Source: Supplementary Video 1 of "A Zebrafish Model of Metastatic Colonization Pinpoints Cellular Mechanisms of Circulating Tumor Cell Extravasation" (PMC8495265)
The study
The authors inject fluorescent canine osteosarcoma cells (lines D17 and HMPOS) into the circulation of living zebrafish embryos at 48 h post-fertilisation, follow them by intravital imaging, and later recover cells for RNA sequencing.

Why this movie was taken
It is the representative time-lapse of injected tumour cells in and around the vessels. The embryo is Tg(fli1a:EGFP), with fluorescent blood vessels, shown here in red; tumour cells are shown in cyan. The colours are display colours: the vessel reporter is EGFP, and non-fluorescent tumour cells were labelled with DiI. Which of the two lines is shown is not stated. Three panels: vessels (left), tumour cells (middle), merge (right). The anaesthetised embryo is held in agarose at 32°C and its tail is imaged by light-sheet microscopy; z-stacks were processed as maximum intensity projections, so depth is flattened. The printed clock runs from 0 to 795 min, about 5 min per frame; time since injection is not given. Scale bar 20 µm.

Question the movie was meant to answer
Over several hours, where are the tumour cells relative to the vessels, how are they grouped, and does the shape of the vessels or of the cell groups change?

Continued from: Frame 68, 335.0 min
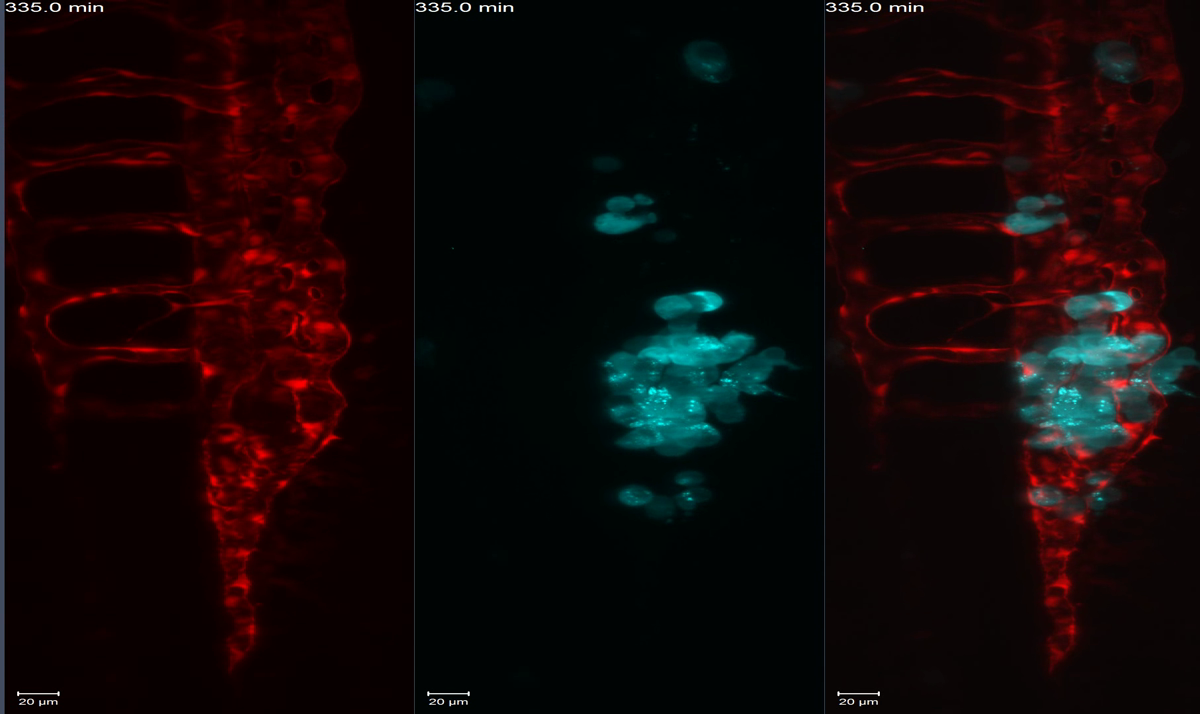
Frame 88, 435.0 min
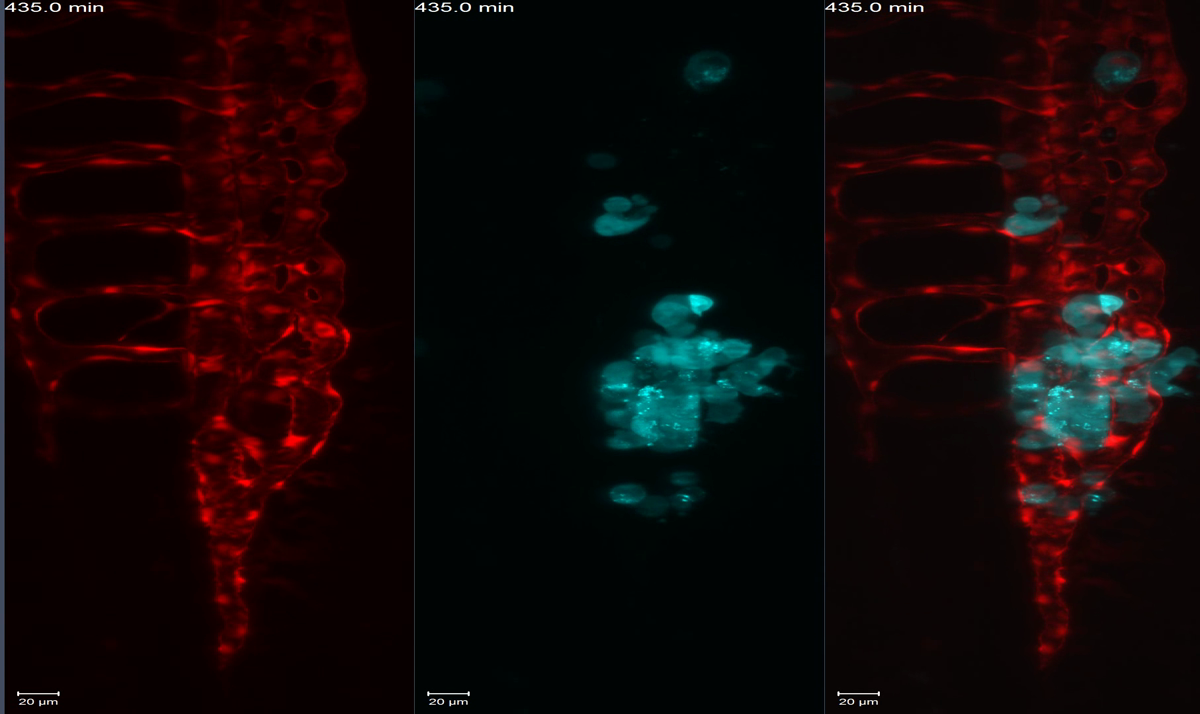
Tumour cells stay arrested, but those in confined spaces keep changing shape. In the chain, the larger dim cell becomes a bigger, rounder profile by about 420 minutes, a second dim cell begins to show headward of it, and their bright neighbour shrinks from a flattened oval to a compact cap. Cells rotating and sliding over one another, or eased confinement, could explain this. In the main mass, tailward cells pack into a smoother block, and a curved endothelial border shows around them from about 385 to 435 minutes.

Past the ventral edge, one cell's process lengthens into a fine filament, longest at about 355 to 395 minutes and reaching about 30 µm beyond the vessel, then shortens and hooks back by 435. Those protrusions therefore look exploratory, and have not carried the cell bodies farther.

The forked endothelial sprout persists without a clear lumen, its long branch dimming near 375 and then recovering to end almost at the tailward intersegmental vessel. The ventral spike disappears into a smoother border, so it was a transient protrusion or local fold. Just tailward of the mass, the endothelial mesh bows outward on its dorsal side into rounded loops. Farther headward, gaps between plexus channels become larger and clearer. Such meshes normally grow and merge in this plexus [PMC10706262], so normal remodelling probably contributes alongside any tumour effect.

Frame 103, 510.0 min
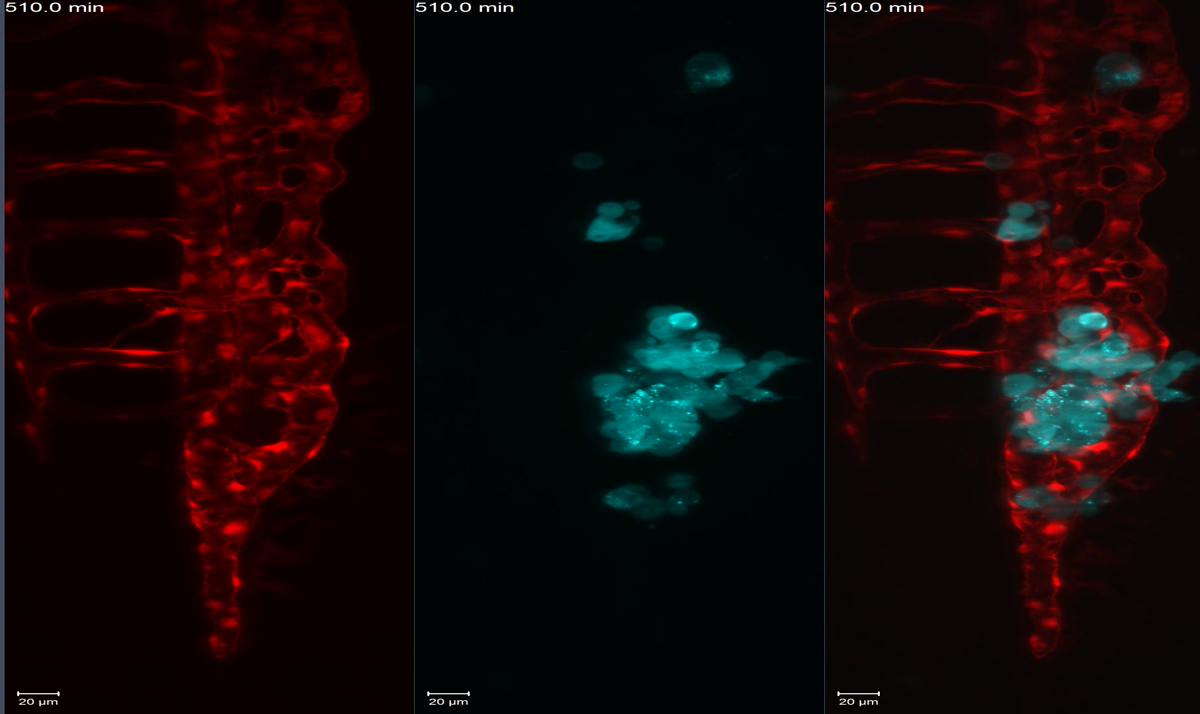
The endothelial sprout makes contact with its second neighbour. Its long branch touches the tailward intersegmental vessel at about 455 to 475 minutes and brightens into a continuous strand, so it now spans the gap between two vessels. No lumen is visible, and contact in projection is not yet a perfused connection.

The tumour cells are packing closer together, still without dispersing. Mostly after about 470 minutes, the chain retreats tailward by about 10 µm against the main mass, opposite to the slight headward drift of the tail tip. Its apparent large dim cell resolves into two overlapping rounded cells, and the bright partner turns from a cap into a rounded cell lying over them, favouring rotation and sliding over lasting growth. Cell adhesion and cortical tension could draw the group together, though pressure or channel narrowing could also do this.

The blocky tailward part of the mass becomes a rounder, lobed cluster, and endothelium forms a clearer curved border around it, so tumour cells and vessel are probably reshaping each other. Past the ventral edge, the blunted processes taper and lengthen again while the cell bodies stay put, supporting repeated probing.

Headward, beside the lodged intersegmental-base cells, a slit between plexus channels widens into a long oval gap, which fits ongoing plexus remodelling away from the mass.

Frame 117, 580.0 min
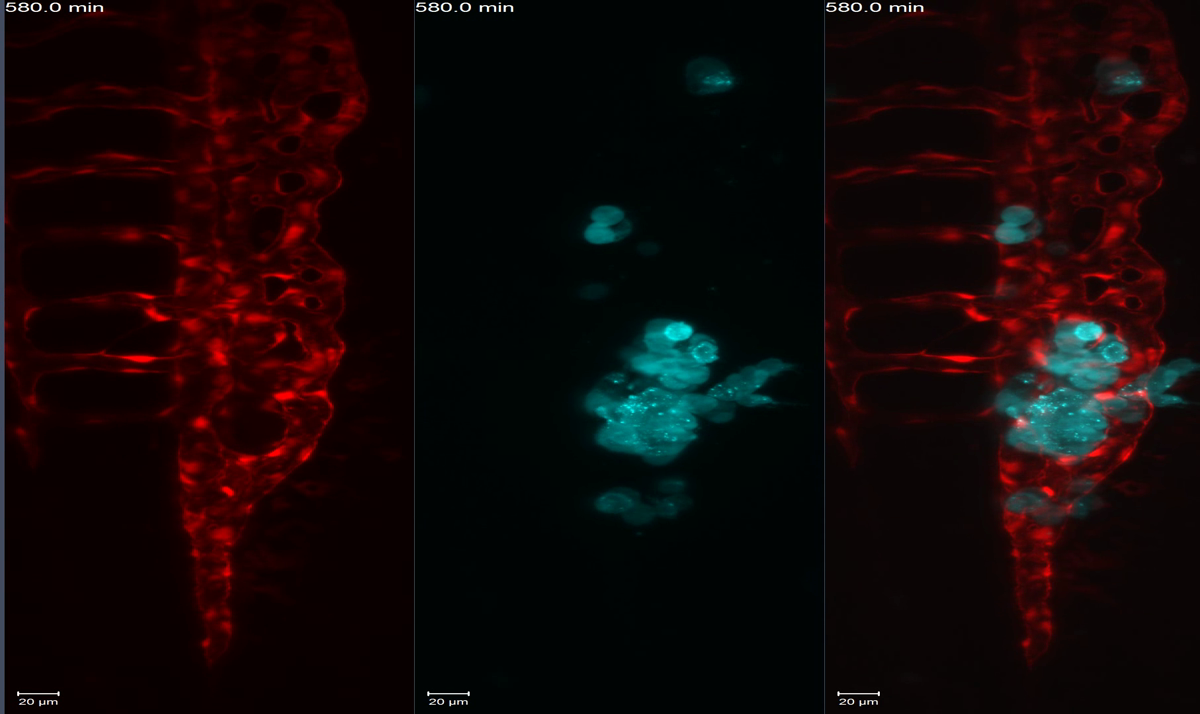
The endothelial bridge is thinning but not lost. Its strand is still beaded and distinct at 545 minutes, then fades from about 555 to a faint, unbroken thread by 580. As it thins, a small pointed nub stands out where it meets the tailward intersegmental vessel, and a bright stump swells at the headward end. This suggests endothelial material drawing back to both ends while a fine process keeps the contact; an unperfused link might be weakly stabilised. The tailmost intersegmental vessel meanwhile becomes clearer, through remodelling or a depth change.

A dim tumour cell on the artery line disappears between 530 and 535 minutes, and a similar one appears in that same interval about 90 µm tailward, past the intersegmental-base cells. This fits release and re-arrest along arterial flow, and suggests that blood still moves in the artery there, although the move itself is unseen.

The intersegmental-base group resolves into two rounded bodies, supporting separate cells or a division over blebbing. In the main mass, individual cells round up, and endothelial signal strengthens where it narrows toward the ventral edge. Beyond that edge, cells elongate obliquely headward without clear net outward advance, so they are still probing from their extravascular position.

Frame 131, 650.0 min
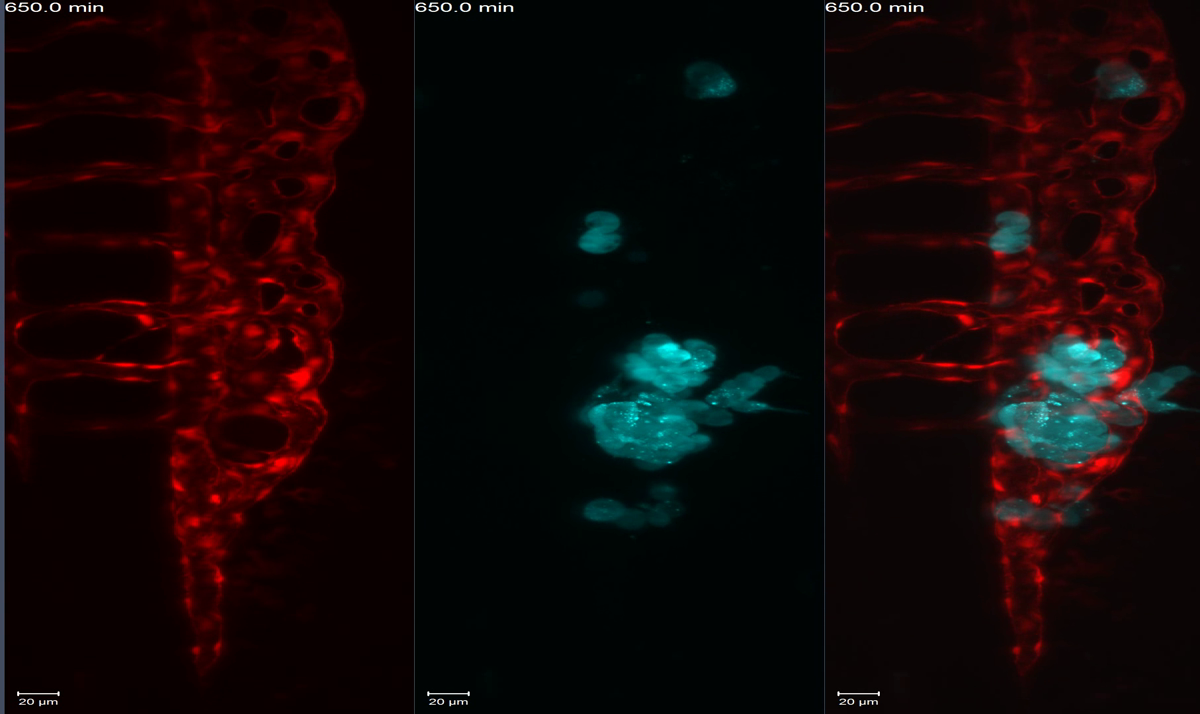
The endothelium is reshaping closely around the rounded tailward tumour mass. An open, curved vessel border there becomes an almost complete ring about 35 to 40 µm across by 650 minutes. The tumour cells send pointed projections from their dorsal edge around 615 to 625 minutes, then smooth into a rounder cluster, while a clearer cleft separates them from the headward group. Endothelium covering or enwrapping a stationary plug has been described for arrested tumour cells in other zebrafish work [PMC4277486, PMC8222393]. Here, though, little endothelial signal shows inside the ring, so the mass may instead fill an opening between channels, or be covered by a wall stretched too thin to see.

In the headward group, the bright cell flattens and the ring-like cell merges into a compact cluster, so packing continues.

The fine strand between the two intersegmental vessels is faintest at about 595 to 605 minutes and slightly clearer again by 640 to 650, so the contact has held throughout.

Past the ventral edge, one cell's outward tip thins into a longer filament while the bodies move little beyond the tailward drift, so probing continues. The intersegmental-base pair stays lodged.

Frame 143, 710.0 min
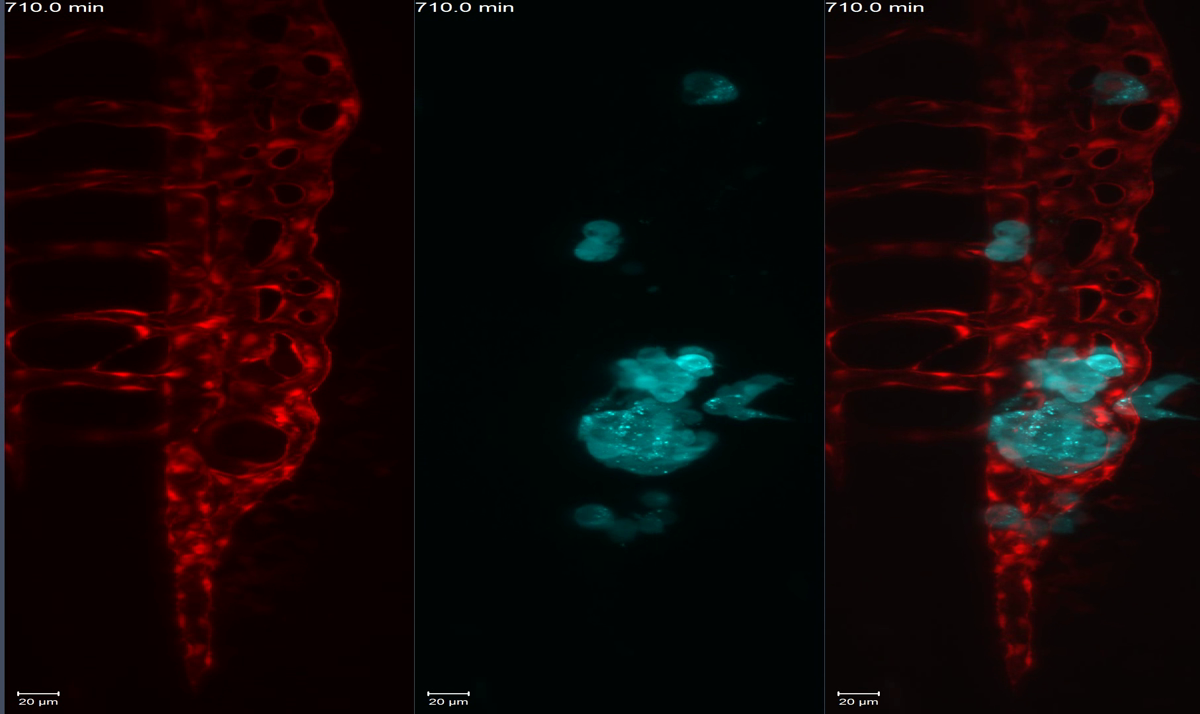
The endothelial bridge persists and strengthens: the fine strand between the two intersegmental vessels becomes a brighter, beaded thread by 700 to 710 minutes, attached to the stump at one end and the nub at the other. This suggests a maintained contact or early anastomosis, though no lumen is visible.

The tailward tumour mass packs into a smoother dome, and the curved endothelial border still fits around it, consistent with mutual reshaping. Beside it, the dim cell held in the ventral endothelial loop since about 210 minutes narrows from about 695, as bright endothelium closes over its site. It may be displaced, moving deeper or dying. In the headward group, the brightest cell shifts about 10 µm ventrally between 660 and 680 minutes, passing through a ring-like shape before compacting at the group's edge. It probably slides over its neighbours, though rotation of the group is possible.

Past the ventral vessel edge, cells form a clearer V, their narrow ends converging at the vessel margin and their tips pointing outward. With most of their bodies now beyond the vessel outline, they may be anchored there while probing tissue.

A dim cell on the artery line vanishes between 670 and 675 minutes. At 675 only, a similar one shows about 45 µm tailward, beside the mass, as if carried on by flow. The intersegmental-base pair stays lodged.

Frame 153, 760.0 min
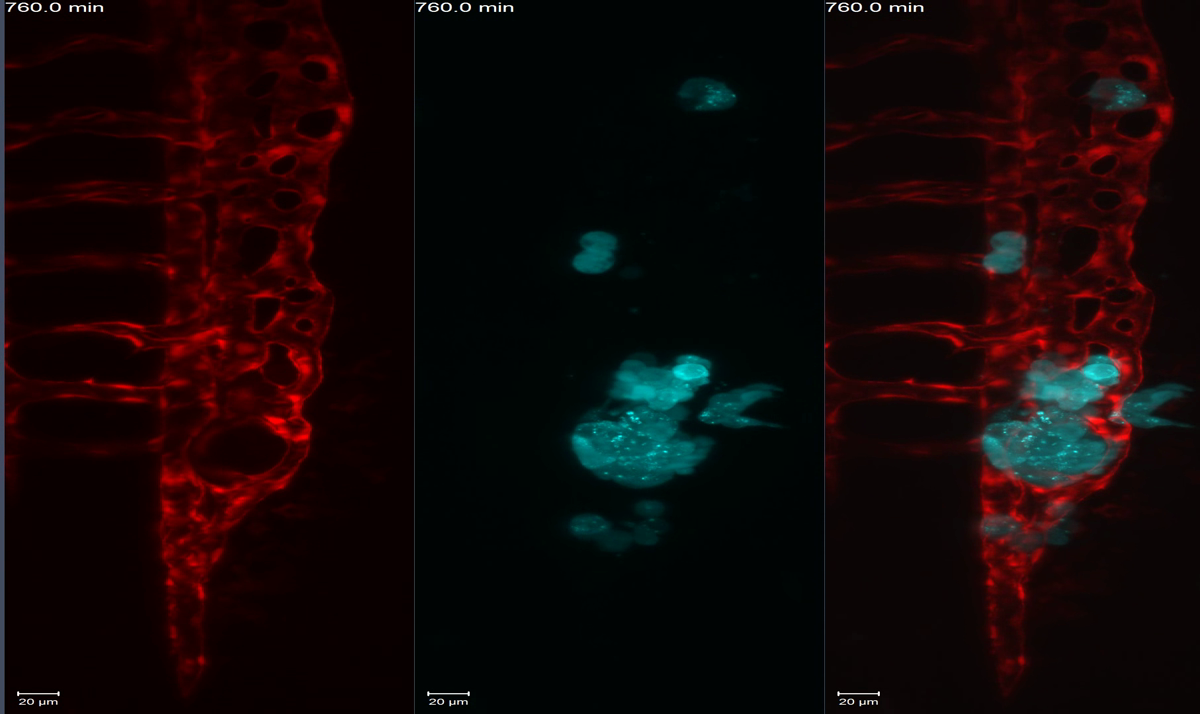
The endothelial bridge is coming apart. Its strand between the two intersegmental vessels breaks in the middle by 720 minutes, its two ends draw back, and little is left by 735 beyond a small nub on the tailward vessel and a bright stump that lies flatter against the headward one by 760. After more than four hours of contact, the link therefore did not last. An unperfused contact without stable junctions might retract this way, and the mid-strand break with ends retracting makes simple loss from the imaged depth less likely.

The dim tumour cell that filled the ventral loop can no longer be made out by about 725 minutes, and a bright endothelial knot occupies its place. Collapse of the endothelium around a lost or displaced cell would explain both.

Around the tailward tumour mass, the endothelial border becomes a smoother, nearly continuous ring about 40 µm across that fits the dome of packed cells. This strengthens mutual reshaping, but enclosure and a distended channel remain hard to separate in projection.

In the headward group, the bright cell rounds up into a ring-like profile without leaving, probably through cortical tension or rotation. The V-shaped cells past the ventral edge keep elongating outward and reach slightly farther into the tissue, while the intersegmental-base pair moves only with the tail's tailward drift.

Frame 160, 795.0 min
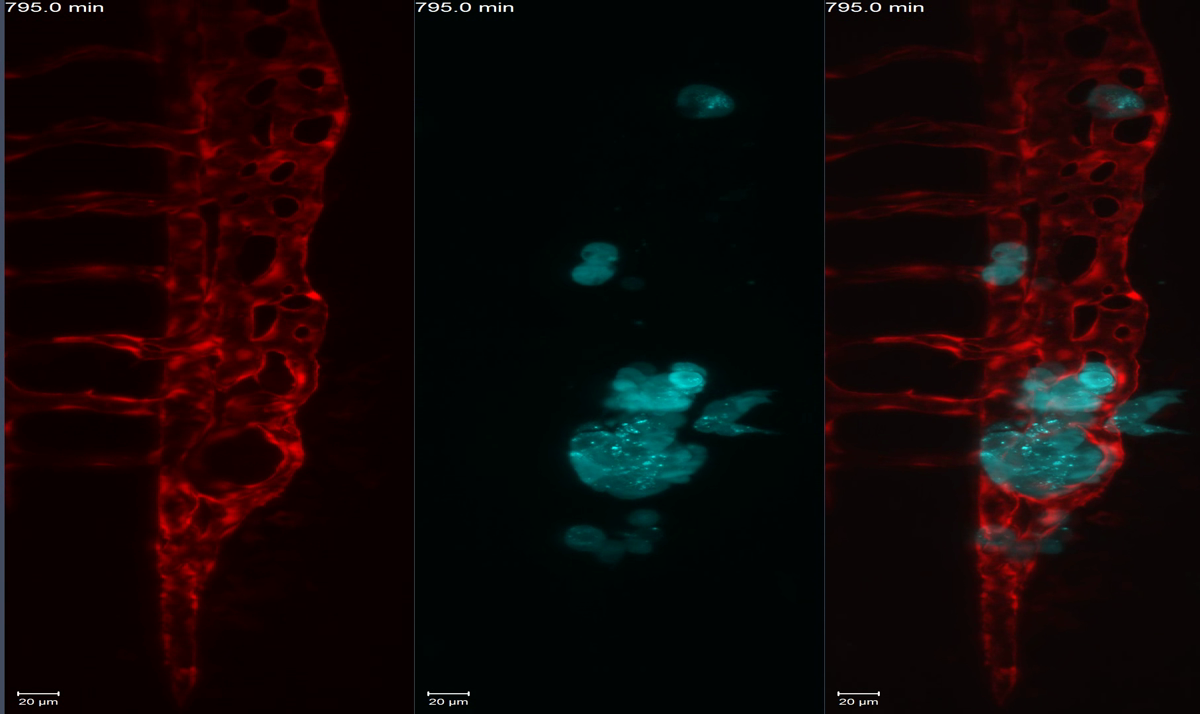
The endothelium is still adjusting its fit around a tumour plug that stays put. Between 760 and 780 minutes, the bright endothelial knot at the headward-ventral corner of the ring spreads into a band along its border, and by 795 the ring narrows slightly across the tail and lengthens along it. The packed cells inside its outline round up too, and a ventral lobe stands out. Endothelial rearrangement and tumour-cell cortical tension probably both contribute. The ring's centre stays almost free of endothelial signal, so a wall over the mass, if present, must be very thin. Farther headward, an existing gap between plexus channels near the ventral edge flattens while a bright endothelial spot grows on its rim, suggesting continued plexus remodelling.

The bridge does not re-form; its stump and nub remain. The intersegmental-base pair and the dim tailward cells move only with the tail's tailward drift, while the V-shaped cells end almost wholly outside the vessel outline, with tips about 26 µm beyond it. Over 13 hours, then, early release and re-arrest gave way to mostly stable, tightly packed groups, with local vessel reshaping and one group of cells most likely outside the vessel, although the crossing itself was not resolved.

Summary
Circulating osteosarcoma cells arrest where the caudal artery turns into the venous plexus of the embryonic tail, probably because channels there narrow and flow slows. At 0 min, a nearly single-file arterial plug joins a broad plexus cluster. Early arrest is partly reversible: the plug collapses between 40 and 50 min, some cells redistribute headward by 90 min, and a lone plexus cell disappears between 135 and 140 min, probably lodging again about 65 µm headward. Blood pressure is the likeliest driver, although flow is not visible; abrupt shifts of the whole tail at 130 and 140 min may have jostled cells too. From about 210 min most cells stay lodged, changing shape and packing together, while a few dim cells still move. One apparently jumps about 90 µm tailward along the artery line at 530–535 min, which suggests some arterial flow persists. Endothelium responds locally: a sprout first crosses the axial vessel border at 165–200 min, joins the headward intersegmental vessel by about 250, touches the tailward one by 455–475, thins without breaking at 555–650, and snaps at 720. From about 385 min a curved endothelial border forms around the tailward mass and becomes a nearly complete ring. Headward plexus gaps also enlarge, consistent with normal remodelling [PMC10706262].

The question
The movie answers this in large part. Grouping and shape change are clear: the arterial column (0 min) becomes a compact mass with a short chain (130), then a headward group and a rounded tailward mass (580, 795). Most cells lie within the vessel outline in projection, where depth is ambiguous. Vessels reshape around the mass, from speckled endothelium (130) to a clear ring about 40 µm across (795). One group of cells lies past the ventral vessel edge. The area it covers outside the vessel roughly doubles in the first 50 min and ends three to six times its starting value, with tips about 26 µm out and only narrow ends at the margin. No labelled vessel overlies that spot at any depth, so an extravascular position is likely. The cells were already partly outside at 0 min, and the crossing of the wall was not resolved.

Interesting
First, the endothelial ring fits the tailward mass, and a smaller loop held one dim tumour cell from about 210 until it was lost at 695–725 min, when the loop closed up. Tumour-covering endothelium is known from other zebrafish work [PMC4277486, PMC8222393], but the ring's centre shows almost no endothelial signal, so the mass may fill an opening between channels or lie under a very thin wall. The fit is clear, the mechanism uncertain. Unprojected sections, a perfused dextran and inert beads of similar size would separate enclosure, distension and passive blockage.

Second, the cells past the ventral edge repeatedly extend and blunt processes, then form a V with ends converging at the vessel margin. They may share one exit site and remain anchored there. Probing is fairly certain, a shared exit is a guess. Tracking single cells in 3D with a membrane-labelled endothelium, with and without actin or integrin inhibition, would test it.

Third, the endothelial bridge holds contact for more than four hours and then breaks. An unperfused connection may be unstable. Normal venous sprouting [PMC6737902], tumour signals or altered flow could each have started it. Contact and loss are fairly certain, a tumour cause weakly supported. Uninjected siblings and junction and flow imaging would test this; VEGF-receptor inhibition needs care, since it reduced extravasation in one zebrafish study [PMC8222393] and promoted the covering type in another [PMC4277486].

